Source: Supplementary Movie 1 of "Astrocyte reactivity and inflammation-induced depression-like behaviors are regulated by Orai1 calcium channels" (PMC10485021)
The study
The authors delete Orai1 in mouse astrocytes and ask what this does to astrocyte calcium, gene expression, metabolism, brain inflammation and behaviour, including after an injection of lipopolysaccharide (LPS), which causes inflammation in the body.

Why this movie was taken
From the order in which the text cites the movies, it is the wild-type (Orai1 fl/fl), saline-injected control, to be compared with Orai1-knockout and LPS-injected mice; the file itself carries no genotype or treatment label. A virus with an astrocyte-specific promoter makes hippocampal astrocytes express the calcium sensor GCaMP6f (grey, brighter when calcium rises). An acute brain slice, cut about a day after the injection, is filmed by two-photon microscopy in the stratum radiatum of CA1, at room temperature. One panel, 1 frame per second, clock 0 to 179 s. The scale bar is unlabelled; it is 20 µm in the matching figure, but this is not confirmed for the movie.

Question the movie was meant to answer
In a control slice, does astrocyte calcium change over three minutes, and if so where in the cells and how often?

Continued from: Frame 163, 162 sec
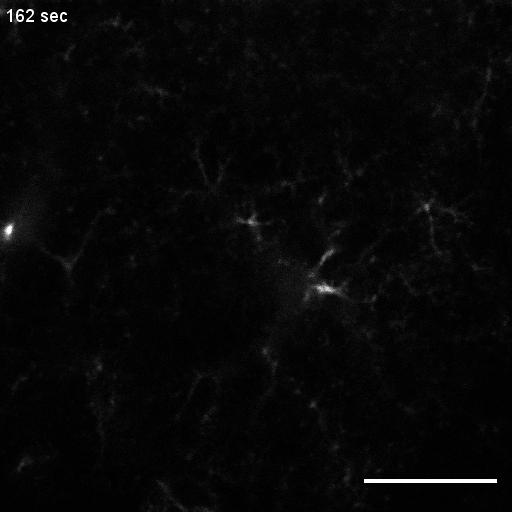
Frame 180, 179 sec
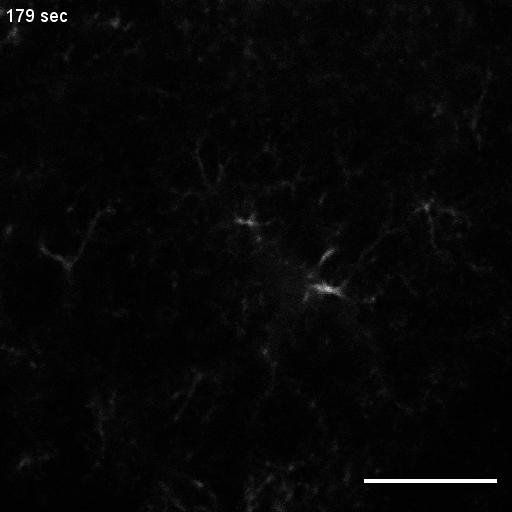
The edge process holds its calcium high longer than before, and the nearest arm of the forked branch rises late and outlasts it. The edge process stays bright through 168 s, dims sharply by 170 s and is faint by 173 s, about eight seconds at half height, as expected when pumps clear calcium. The near arm starts to gain at 167 s, while the edge process is still bright, strengthens as that process decays, is strongest at about 171 to 176 s and weakens by 179 s; the other arm changes little. That selectivity favours calcium over refocusing. The arm also rose with the edge process at 100 and 130 s, but within about a second rather than after five, so a link is plausible with a variable delay: IP3 or calcium may pass through shared cytoplasm or gap junctions, with release renewed in the arm. Independent events remain possible.

The central soma shows no new rise and declines slowly, still somewhat brighter than at its lowest at 19 and 56 s. Processes entering view far below it show that slow drift continues. Over three minutes this cell has had both somatic rises and separate process signals; Orai1's contribution needs the knockout comparison.

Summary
Astrocytes raise calcium by releasing it from the endoplasmic reticulum and admitting it through membrane channels such as Orai1, which opens when the store empties; pumps then clear it. Here, in a slice that is probably the saline control, the central astrocyte very likely has repeated somatic calcium signals. Its soma is already bright at 0 s, darkens by 16 s, rises at least fourfold at 22 to 23 s, falls by 44 s, rises about fourfold again at 58 to 59 s and falls by 87 s. A slower rise from 101 to 112 s and a modest one at 137 to 140 s follow. The 22 s rise starts in the lower process at 19 to 20 s and reaches the soma about two seconds later; the 58 s rise spreads outward into the opposite process and the spur over three to four seconds. A rise in the lower process at 46 to 50 s stays local.

A process at the field edge is separately active: for about ten seconds from 20 s, then strongly at about 55, 100, 130 and 162 s, each lasting roughly three to eight seconds. The nearest arm of a forked branch follows the last three. A distal branchlet segment brightens at 25, 43, 51 and 111 s, probably from local signals.

The imaged plane also drifts slowly, and by 179 s most of the cell's original processes have gone from view. That cannot explain the abrupt somatic rises, because the attached processes keep their outlines and the surrounding field changes no more than usual.

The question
Astrocyte calcium very likely changes over three minutes without added stimulation, in the soma and in processes. The central soma has two clear rises (22 and 58 s), lasting roughly 15 and 25 s at half height, one slower rise from 101 s, a modest one at 137 s, and the tail of another at the start. The edge process has four large events and one early event along its shaft, with small flickers at 69, 120 and 156 s. For comparison, spontaneous somatic events in CA1 stratum radiatum slices from younger mice averaged about 0.5 per minute in other work (PMC5501536).

A rate for this genotype cannot be taken from one cell and one edge process whose parent cell is unseen. Slow drift can hide or mimic signals in fine branches and may contribute to the later, smaller somatic rises, and one unlabelled control cannot show Orai1's role.

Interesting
1. Calcium enters the soma from the lower process at 22 s, but a rise in the same process at 46 s does not. Hippocampal astrocytes in awake mice pass calcium from processes to soma conditionally (PMC11089000), and cortical ones do so once about 23% of the arbor is active, with IP3 receptor type 2 required (PMC11649242). Confidence is high for the order at 22 s and low for a threshold, with one success and one failure. Volumetric imaging with a calcium-independent red marker, in IP3R2-deficient and Orai1-deficient astrocytes, would test it.

2. Somatic calcium rises in a second or two but stays high for 10 to 20 s. Sustained entry, possibly through Orai1, or repeated store release could hold it up; in other work, calcium-free medium removed about a third of somatic events (PMC5501536). Confidence in the plateaus is good, but the source is a guess. Comparing plateau length with and without Orai1, or in calcium-free solution, would separate these.

3. The edge process repeats its large rises every 30 to 45 s, and the near arm of the forked branch rises within about a second at 100 and 130 s and after about five seconds at 162 s. Store refilling could set the pace, and shared cytoplasm or gap junctions could link the two. Synaptic drive is less likely, since such events persisted in tetrodotoxin in other work (PMC5501536). Confidence is good for recurrence, moderate for the link and low for a rhythm. Three-dimensional tracing, gap-junction block and SERCA block would test these.

